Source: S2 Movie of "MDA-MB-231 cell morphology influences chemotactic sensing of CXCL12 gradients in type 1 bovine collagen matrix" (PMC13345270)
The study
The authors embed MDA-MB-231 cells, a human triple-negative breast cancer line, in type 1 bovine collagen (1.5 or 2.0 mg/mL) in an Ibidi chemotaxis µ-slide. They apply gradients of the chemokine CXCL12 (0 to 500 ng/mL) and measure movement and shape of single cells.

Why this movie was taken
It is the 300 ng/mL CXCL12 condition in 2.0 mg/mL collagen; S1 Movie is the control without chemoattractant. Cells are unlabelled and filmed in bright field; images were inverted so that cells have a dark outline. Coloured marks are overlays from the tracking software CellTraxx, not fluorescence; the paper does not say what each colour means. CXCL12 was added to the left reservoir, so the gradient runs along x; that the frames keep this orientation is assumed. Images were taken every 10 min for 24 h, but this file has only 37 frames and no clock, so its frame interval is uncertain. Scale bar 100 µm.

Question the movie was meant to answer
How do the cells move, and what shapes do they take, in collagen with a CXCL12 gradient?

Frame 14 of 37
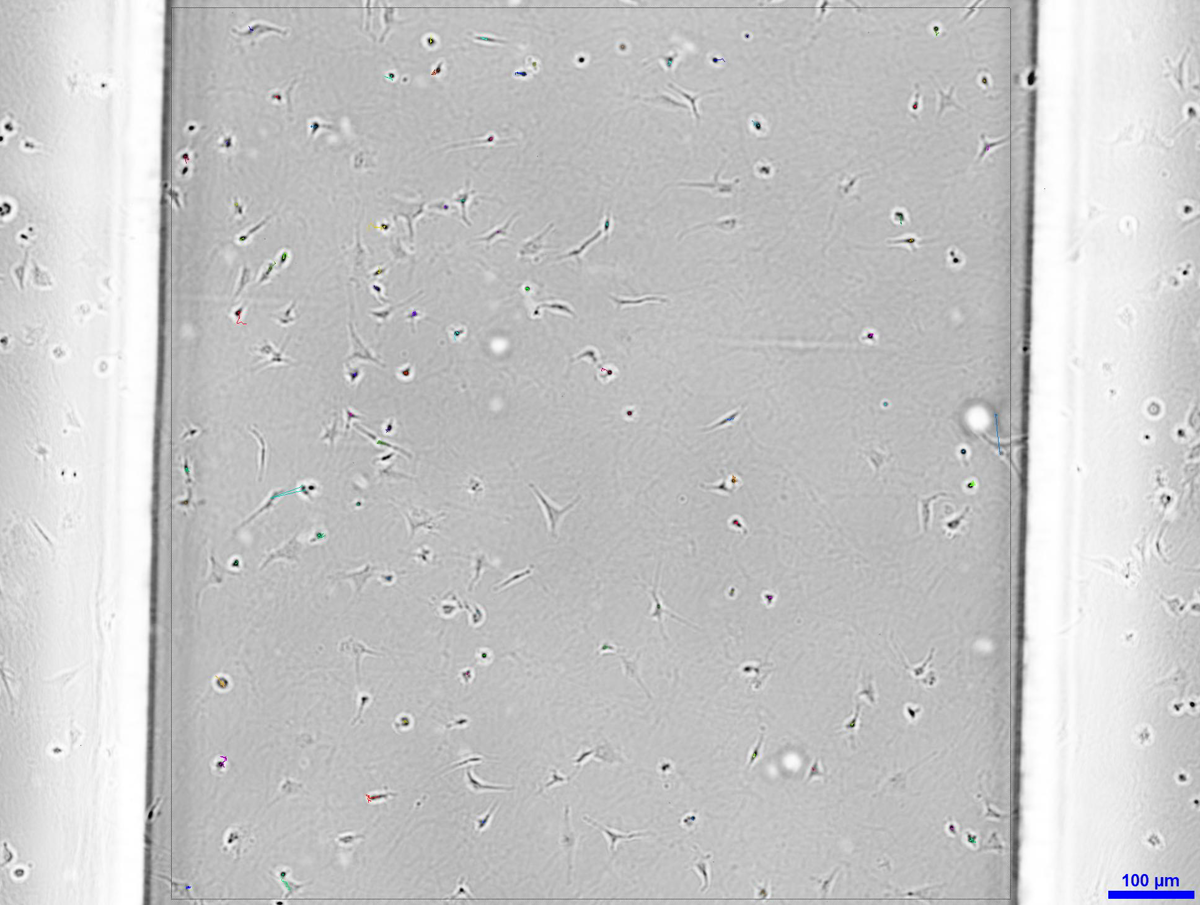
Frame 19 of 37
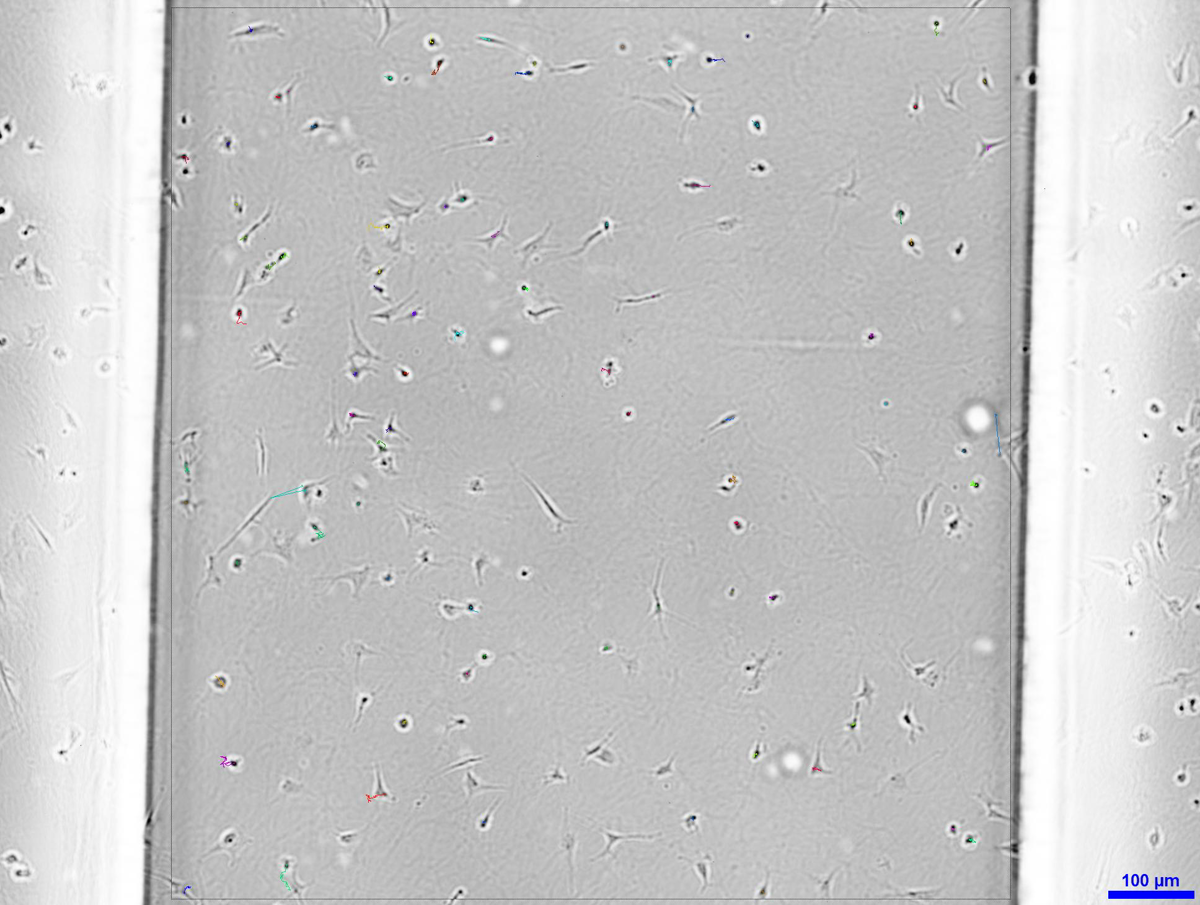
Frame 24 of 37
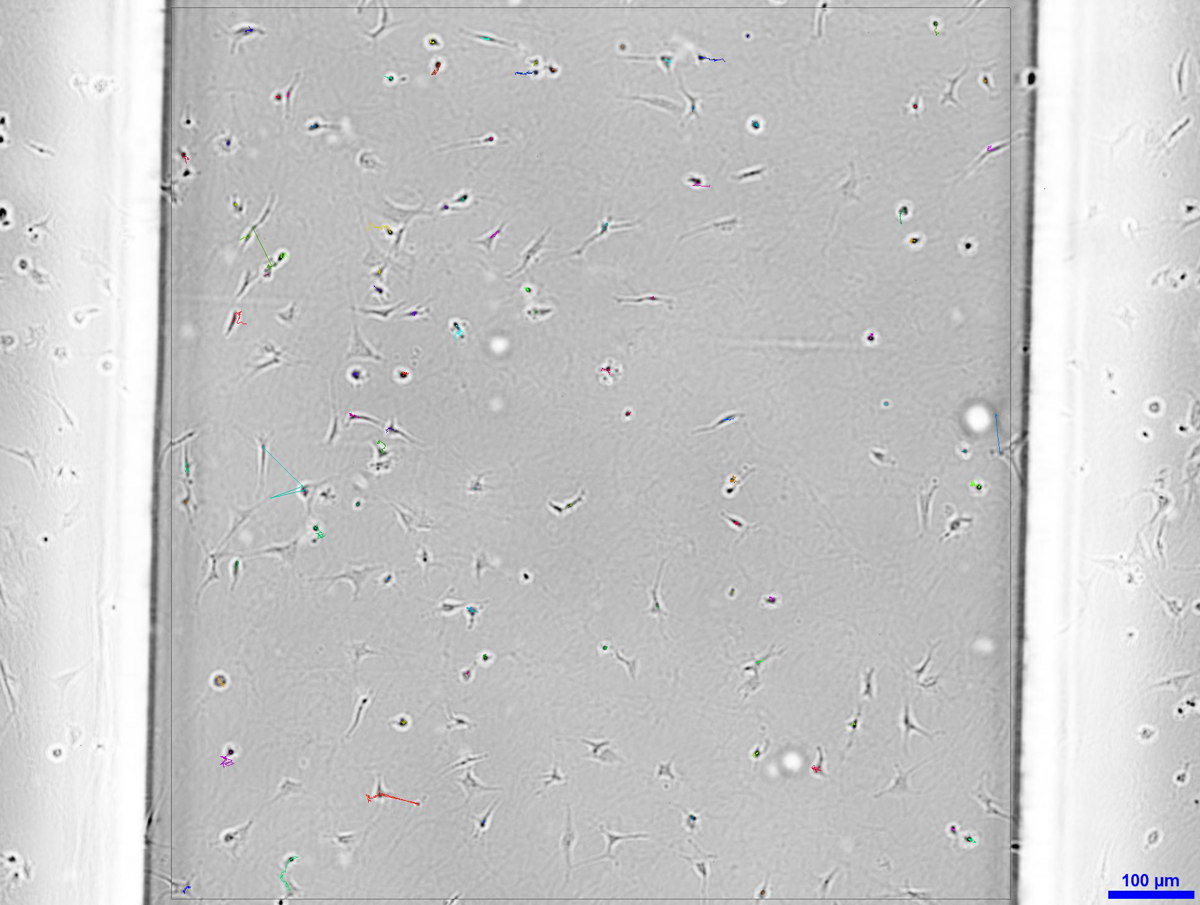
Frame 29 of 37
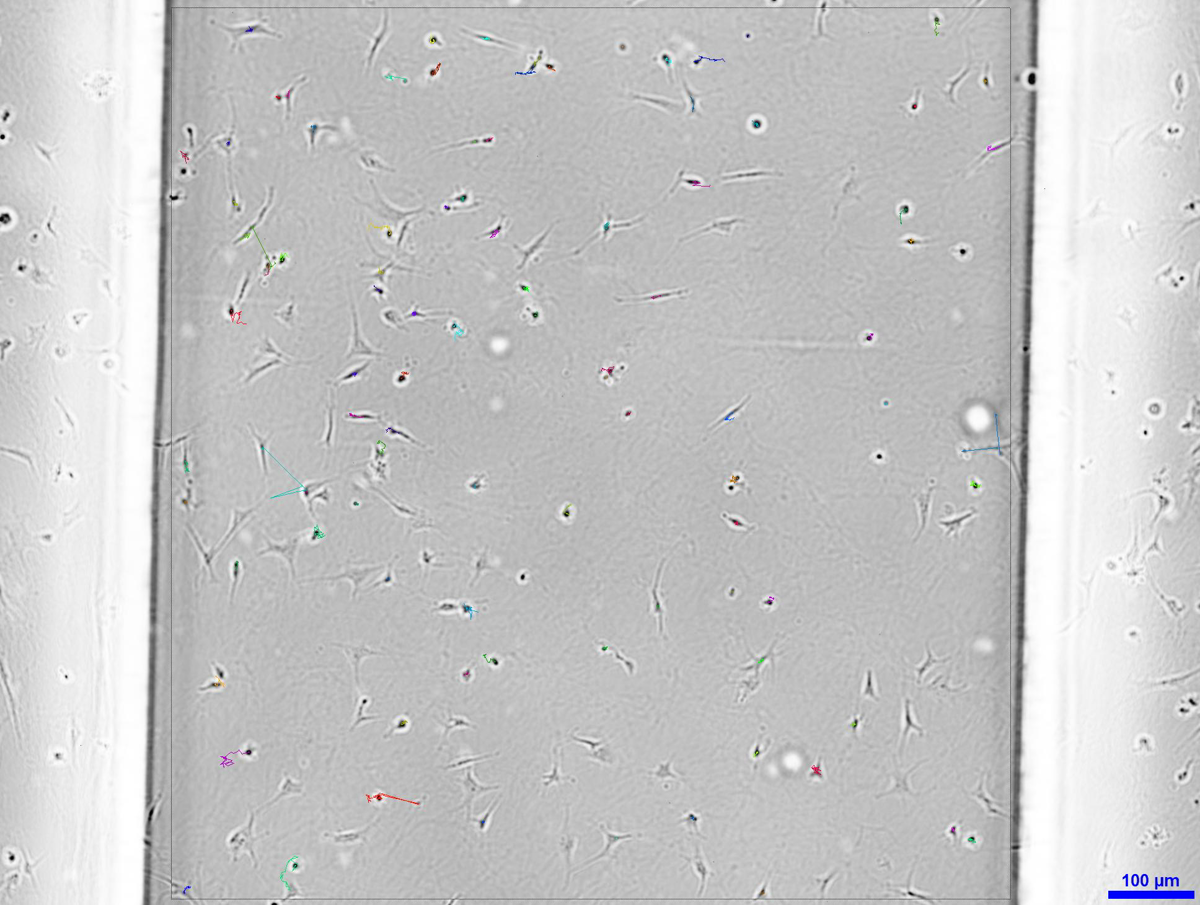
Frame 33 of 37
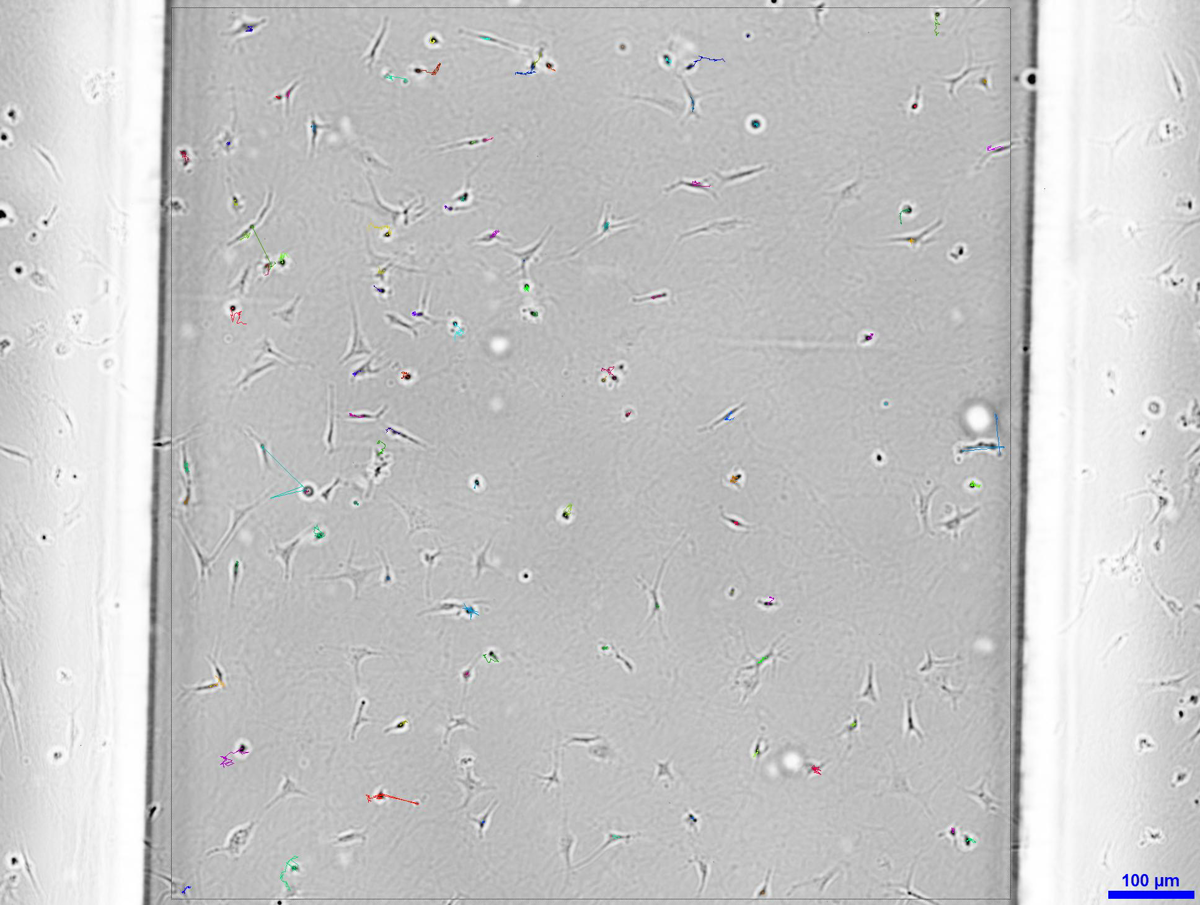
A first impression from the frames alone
Daughters spread within a few frames and stay rooted at the mother's site, perhaps reusing her adhesion geometry. Seen: a spiky, triangular cell becomes a smooth sphere (about frames 14-25), elongates and divides (26-27). By frames 28-29 the daughters already carry processes. Through frame 35 they form a V whose arms run upward and toward the left while the inner ends stay together; they separate only near frame 37. Known: cells on 2D substrates can keep retraction fibres in mitosis that guide respreading. Inference: collagen aligned by the mother, or residual matrix contacts, may give a positional and polarity memory. The arms lie partly on the assumed CXCL12-source side, but one division cannot show chemotactic repolarisation. Division may also be a rare moment when a cell leaves its site, since one of two daughters must shift.

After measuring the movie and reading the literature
Daughters did not regrow mother's visible arms
In one filmed division, a breast cancer cell in collagen pulled in its arms, rounded up and split, and its two daughters soon spread while touching tail to tail, with new arms pointing where the mother's visible arms had not been, so this single case gives no support to the idea that they reused her anchor points.

What cannot be tested comes first: nothing here labels membrane, integrin or collagen, and only one division in the two movies allows a fair comparison of mother and daughter arms. The claim kept is therefore 1 of 1, in one cell.

The event is real. There is no measurable drift. The cell has arms in frames 4-8, retracts them at 9, is a smooth sphere from 14 to 25, elongates at 26 and is two bodies at 27. Processes appear at 28-29. The daughters form a V, joined at their inner ends, until a gap opens at 36-37. 'Rooted' fits the tails; the bodies end about 20 um from where they began. At 10 min per frame, which is inferred, contact lasts about 100 min.

The visible arms were not reused. The mother's pointed mainly down, with weaker ones to the lower and upper right; the daughters' pointed up and left. The correlation is -0.28, rank 21 of 24 rotations, and no time window or radius matched. This means no match, not avoidance, because the armless sphere scored as low. The measure found persistent arms at rank 1 in 7 of 12 nondividing cells, and at rank 5 or better in 11; but one nondividing cell scored as poorly as the dividing one. The change need not be due to division. An arm from before filming or an old collagen track remains possible; faint lines near the division axis are too weak to decide.

The control movie without CXCL12 has three divisions. All three pairs stayed together, one only followed for a few frames; one of three clearly spread fast. One also had left-pointing arms, among others. These cases give no reason to invoke the chemokine. The only control mother with arms appeared to match her daughters (r=0.73), which goes against my reading, but her armless sphere matched at 0.87, so that test is confounded.

The simplest account is ordinary mitosis, with tails in contact until late separation. The nature of that contact is untested.

The source text reports no division, nor do Figs 2-5 or S5 Fig; Figs 6 and 7 were not opened. Footprint memory and its loss under Ras are published in 2D, and division of this line in collagen is published. What is left is one unlabelled example, of low interest until many divisions are counted.

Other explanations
(a) Daughters reuse the mother's visible arms: ~5% for this cell. Against: 0 matches in any window. For: S1 x381,y749 gave r=0.73 at zero shift, but the frames in which that mother was an armless sphere gave r=0.87, so this is confounded. (b) An older collagen track, residual contacts or pre-recording arm guides the division axis or an arm: ~10-15%, cannot be tested without reflection imaging and an adhesion label. For: axis 57/237 deg from frame-27 centroids and texture at 57.6 deg in the SW sector. Against: texture 79 deg in the NE sector, 85.5 deg overall, near background contrast; the daughter's arm runs beside the SW line, not on it. (c) Arms change with time, irrespective of division: possible; 1 of 12 nondividing cells scored as poorly. (d) Chemotactic repolarisation: <5%; one event, one arm points mainly up. S1 x827,y699 without CXCL12 also has left and lower-left arms, though also downward and upper-right ones. (e) Drift, overlay or splice artefact: rejected (overlays masked). (f) Two overlapping cells: unlikely, one sphere for 12 frames becomes two bodies. Not mutually exclusive; (b) and (c) can hold with the best explanation.

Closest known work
Nearest opened: PMC4872764 (passages). MDA-MB-231 and HT1080 divide in collagen; over 25% of MDA-MB-231 divide elongated; the long axis of elongated cells predicts the division axis through local confinement. Same line and collagen; it concerns division axis, and the passages read do not compare daughter arms with the mother's. PMC7614879 (passages): 2D MCF10A; daughters respread along retraction fibres into the mother's footprint, and oncogenic Ras makes daughters escape it. It holds both the proposed idea and its failure; differs in 2D and cell type. MDA-MB-231 carries mutant KRAS (established knowledge); a link here is untested. PMC7887597 (passages): cancer cells push on collagen along the mitotic axis. PMC10553821 (passages): embryonic mesenchymal daughters disperse rapidly after division. PMC10104879 (abstract only): weak matrix adhesion in mitosis. Left as new: only a single unlabelled 3D example without arm match.

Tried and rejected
Sphere-template screens with inspection of tile strips gave one completed division in S2 and three in S1; out-of-focus or elongated divisions may be missed, so these are not rates. S2 x309,y494 rounds near the end without dividing. S1 x381,y749 arm match r=0.73 was set aside because its armless sphere gave r=0.87; that background was built from the same sphere frames, and static lines and a neighbour's process lie in the ring. It is neither support nor refutation. 'Avoidance' of the mother's arms was rejected because the armless sphere gave the same r=-0.28 at one radius. Faint-line orientation was too weak to use. The idea that division is a rare moment of leaving a site was not tested. Correction: my earlier draft gave 8 of 12 nondividing controls at rank 1; a check shows 7 of 12.

